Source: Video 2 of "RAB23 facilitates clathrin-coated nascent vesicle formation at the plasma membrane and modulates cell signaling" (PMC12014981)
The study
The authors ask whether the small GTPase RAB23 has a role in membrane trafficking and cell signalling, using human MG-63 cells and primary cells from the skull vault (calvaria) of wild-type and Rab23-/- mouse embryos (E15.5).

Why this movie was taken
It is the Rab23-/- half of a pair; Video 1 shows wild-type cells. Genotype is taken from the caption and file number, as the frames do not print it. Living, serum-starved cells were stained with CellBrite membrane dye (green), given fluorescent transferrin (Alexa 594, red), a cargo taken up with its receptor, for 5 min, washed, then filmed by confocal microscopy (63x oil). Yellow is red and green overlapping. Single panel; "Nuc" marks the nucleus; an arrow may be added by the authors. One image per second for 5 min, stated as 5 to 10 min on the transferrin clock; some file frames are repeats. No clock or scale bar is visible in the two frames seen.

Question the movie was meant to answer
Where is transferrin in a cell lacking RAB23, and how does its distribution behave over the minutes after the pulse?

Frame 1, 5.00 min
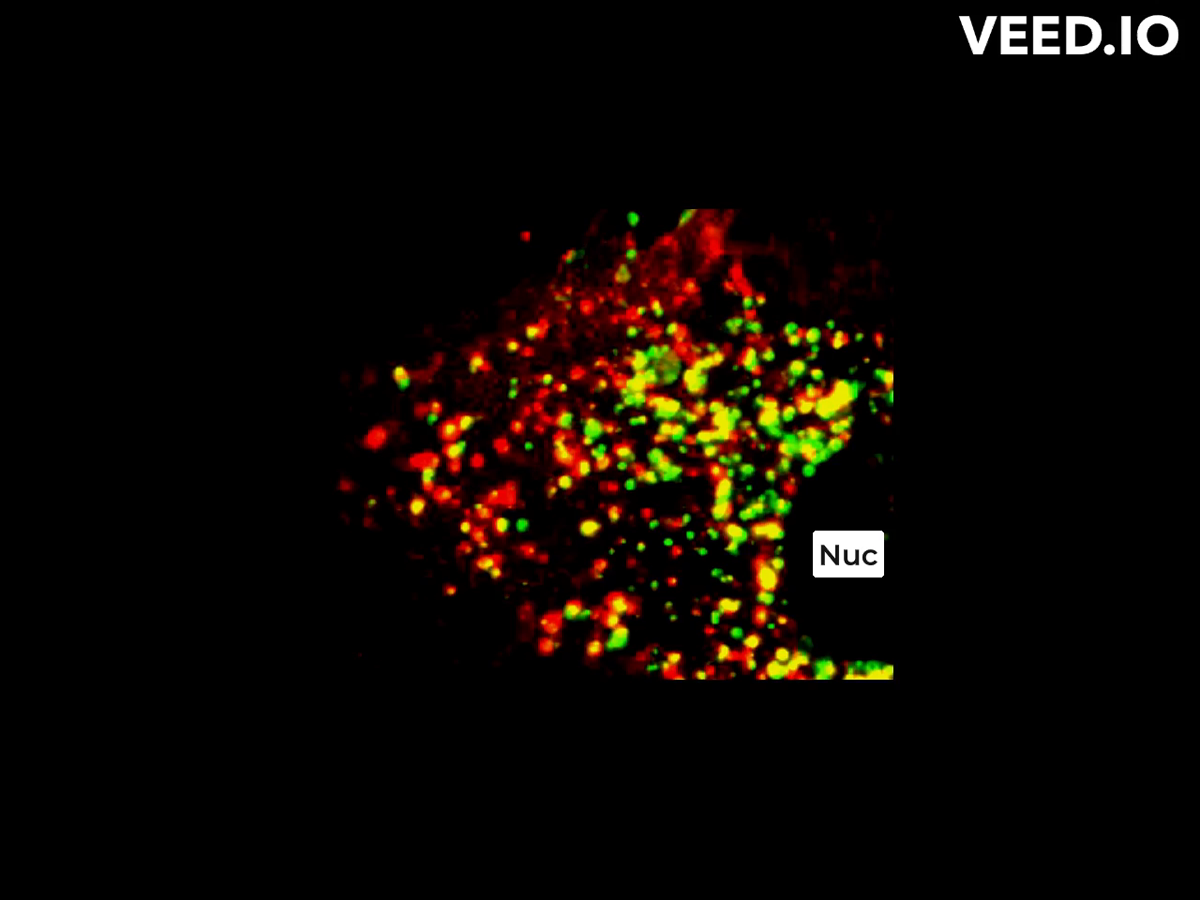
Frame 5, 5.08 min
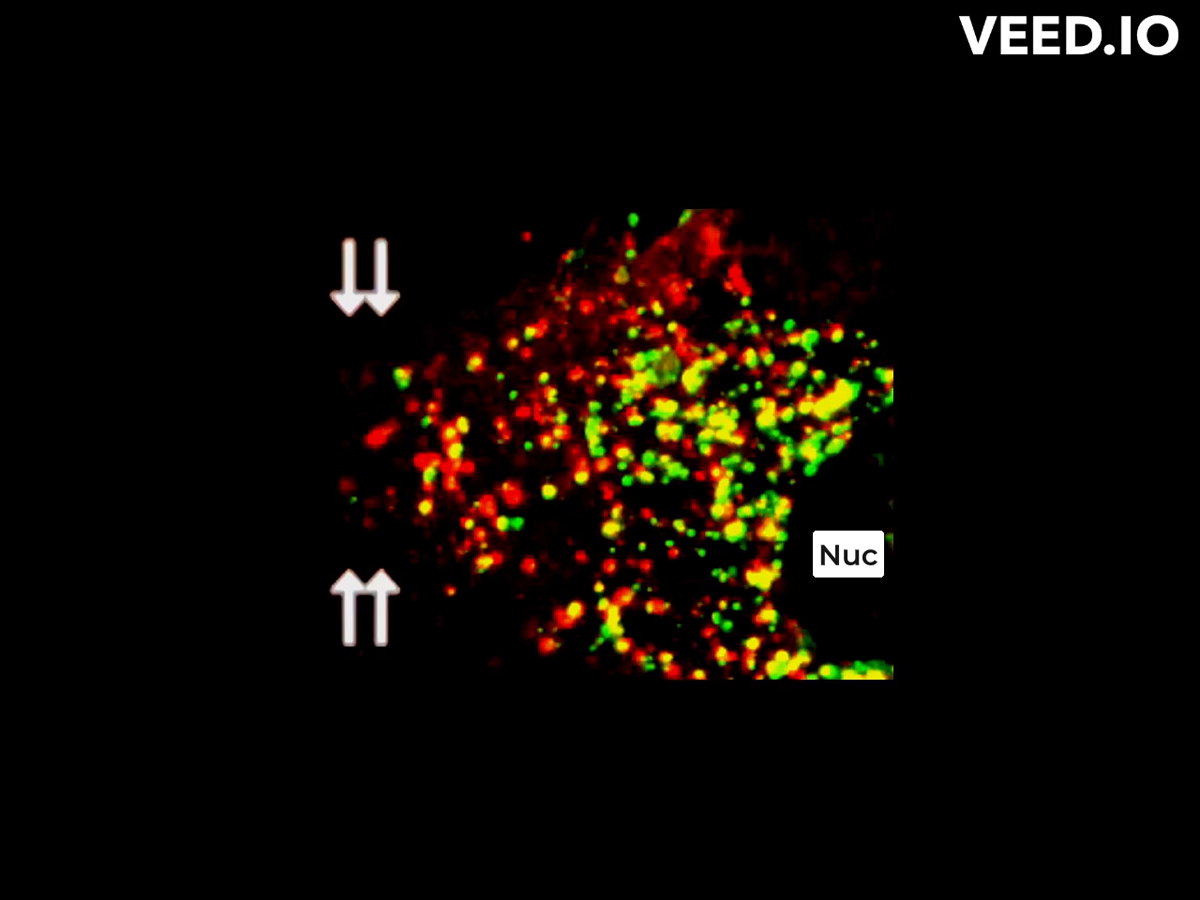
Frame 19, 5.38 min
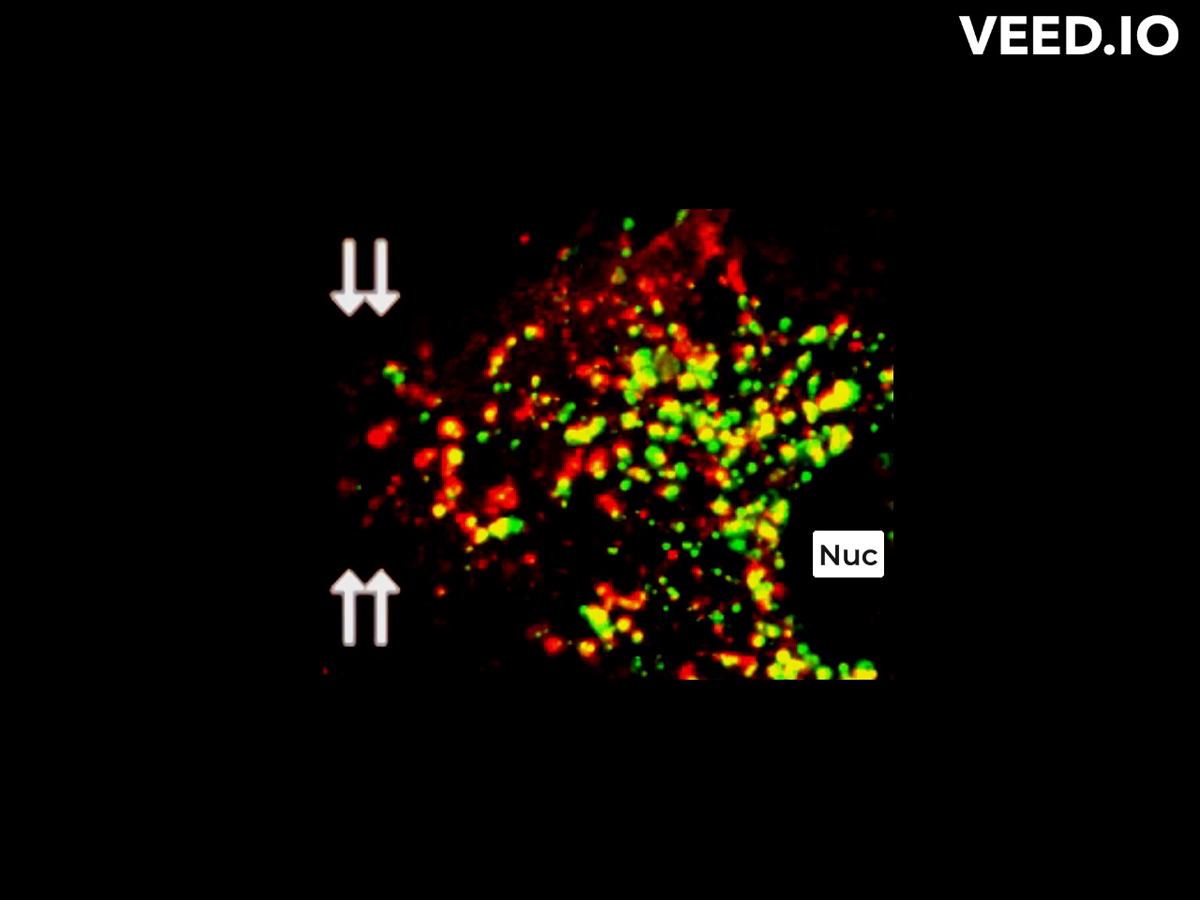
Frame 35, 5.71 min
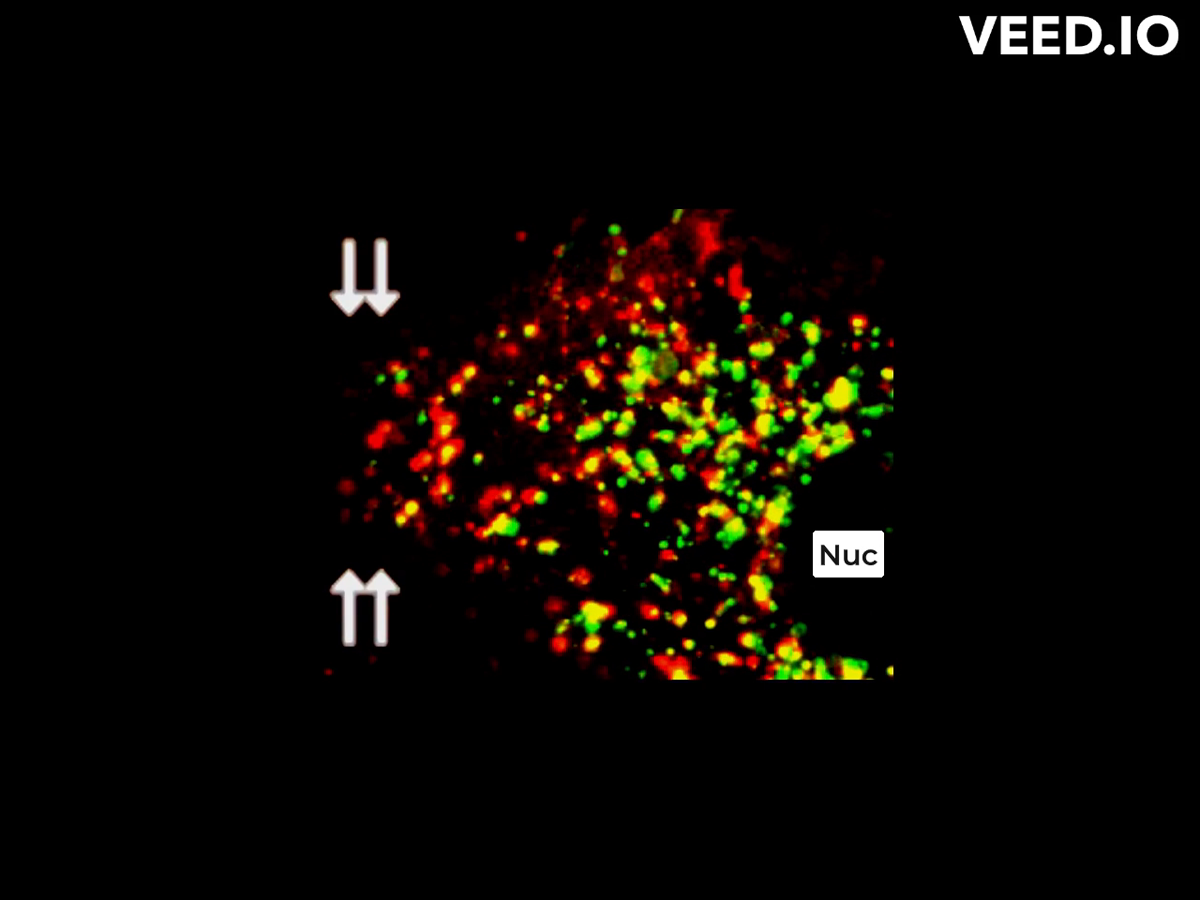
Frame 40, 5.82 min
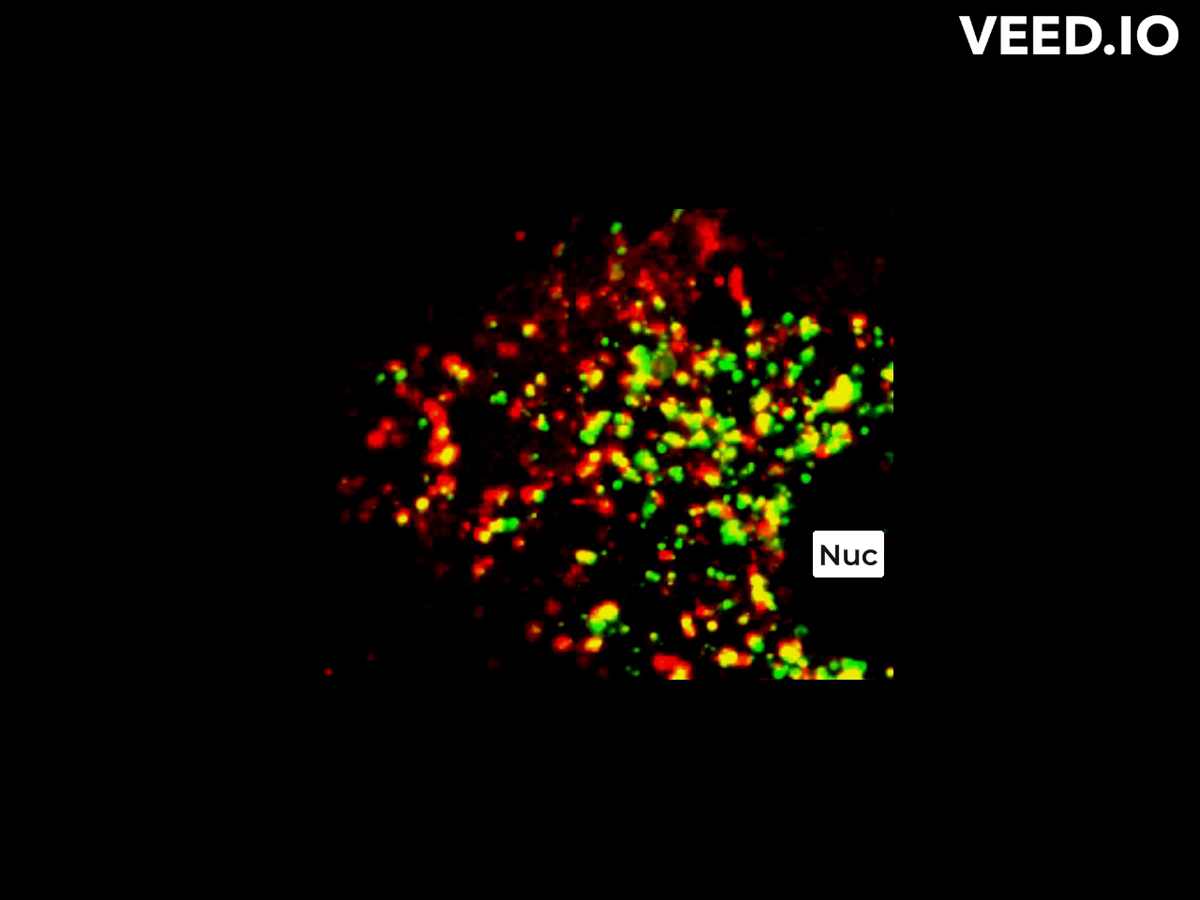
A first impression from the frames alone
Without RAB23, transferrin keeps its peripheral share although single endosomes still run inward. Seen: individual double-positive endosomes move inward (clearest at 5.67-5.95 min), yet transferrin puncta remain prominent in the periphery at 10 min. Earlier measurements gave a peripheral share of about 39 per cent at the start and 40 at the end, against a fall from about 46 to 37 per cent in the paired wild-type cell. Inference: motors can still engage, but net inward flow may be slowed or cancelled by outward traffic. That would place any defect in commitment or sorting, not in motility itself. One cell per genotype cannot exclude ordinary variation, and the mutant starts with a lower share.

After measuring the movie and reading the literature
Transferrin stays peripheral without RAB23: already reported
In one mutant cell the edge keeps its share of a fading transferrin signal while at least one endosome runs inward, which agrees with the retention the paper already plots, but the movie cannot say whether entry, sorting, return traffic or motility is at fault.

Tests that fell short come first. No valid count of inward and outward runs was obtained: wide-gate tracking missed the one run visible by eye and found more runs in shuffled frames. The idea that wild-type contents merely drifted was also not supported. An isolated dye streak and the nuclear edge did not follow the image shift, so that 22-24 pixel shift may include real inward movement, which my registration would remove.

What is seen is one mutant and one wild-type cell. In the mutant, the 40% of cell area farthest from the nucleus holds 36.4% of transferrin at the start and 36.6% at the end, uncorrected. This is a kept share of a fading signal: about half the red is lost both far from and near the nucleus. Bleaching, focus and release cannot be separated here. The farthest quarter does more than hold: it rises from 19.7 to 22.9%, and rises in six of six tests leaving out one sector. In the wild-type cell the farthest quarter falls from 18.0 to 14.1%, also in six of six. Broader zones are less secure: leaving out one wild-type sector turns the 40% zone's fall into a rise of 0.4 points, and membrane dye falls with transferrin.

One mutant endosome moves 114 pixels closer to the nucleus in eight steps. Inward motility is therefore not abolished; one run cannot show that it is normal. A correlation test that responds to added synthetic runs finds no lasting net direction in the mutant, with a small early outward bias, and a slight inward tendency in wild type. Flow cancelled by return traffic is possible but not shown.

The paired rim clips agree with retention: 85% of signal kept in the mutant, 51% in wild type, though brightness jumps near their ends. The paper plots the same contrast over 10 to 12 cells per group (Fig. 4f), says internalised patches are often expelled to the periphery and captions this movie as rapid recycling. It favours slow coated-vesicle formation, supported by AP-2 association at 10 minutes and acid stripping; flow cytometry at 10 minutes is marked 0.07. Its rescue measures total uptake, not location. Myosin-Vb tethering is a known route to peripheral transferrin, and dynein tracking shows how runs should be scored.

Verdict: retention is the source paper's own finding. The reading of a sorting defect with intact motors is untested.

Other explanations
1. Ordinary cell-to-cell and field variation explains the Video 1-2 contrast alone; about 35%. For: one cell each, cropped fields at different angles, sector dependence. Against: the rim clips and Fig. 4f point the same way.
2. Drift or focus makes the wild-type fall; about 20%. For: a 22-24 px shift, and registration cuts the fall from about 9 to 3-5 points. Against: the landmark test did not show a rigid shift, and the far quarter still falls.
Causes of any real retention:
3. Slow coated-vesicle formation (the paper); about 40%. For: AP-2/transferrin co-localisation higher at 10 min (Fig. 4h), less acid-resistant transferrin (S11), retention in S12. Against: flow cytometry at 10 min is marked 0.07, not significant (S10); at 5 min AP-2 co-localisation is lower in mutant; many puncta here are mobile.
4. Outward return cancelling inward flow (first reader; the paper's 'rapidly recycled'); about 15%. For: an early outward bias. Against: it is absent at lag 3, reverses later, and is one of several windows.
5. Commitment or sorting defect with intact motors; about 10%. For: 1 inward run. Against: no valid run rate or speed in either genotype; partial motility loss not excluded.

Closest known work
PMC12014981 (source, opened): nearest. Same retention and outward return; differs in placing the defect at vesicle formation. Left as new: only the flat whole-peripheral share beside one inward run, in 1 cell.
PMC2533098 (opened in part): myosin-Vb as a dynamic tether of peripheral transferrin endosomes, slowing perinuclear delivery; same idea, different protein and cells.
PMC3167862 (opened in part): Rab5 endosome tracking, long inward runs mostly dynein-driven; gives the test missing here; no RAB23.
PMC3283694 (not opened, title and abstract opening only): PICALM required for transferrin internalisation; no RAB23.

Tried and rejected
Edge-distance zones: the mask counted the nuclear border as cell edge. Short-gate tracking: not shift-corrected and its 10 px gate cannot follow the visible run; it gave outward net motion in the mutant and later inward motion in wild type. Wide-gate tracking: runs in/out mutant 54/42, wild type 36/29, but shuffled frames gave 500/389 and 390/321 and it missed the visible run; not used. My first reading, that the wild-type contrast is largely whole-image drift over uniform fading, is withdrawn: the landmark test did not support it and the far quarter contradicts uniform fading. Landmark limits: the streak is faint late and may be part of a cell. Videos 3-4 jump in brightness near the end (Video 3 0.52 to 0.72), inside the last window used for the rim ratios.

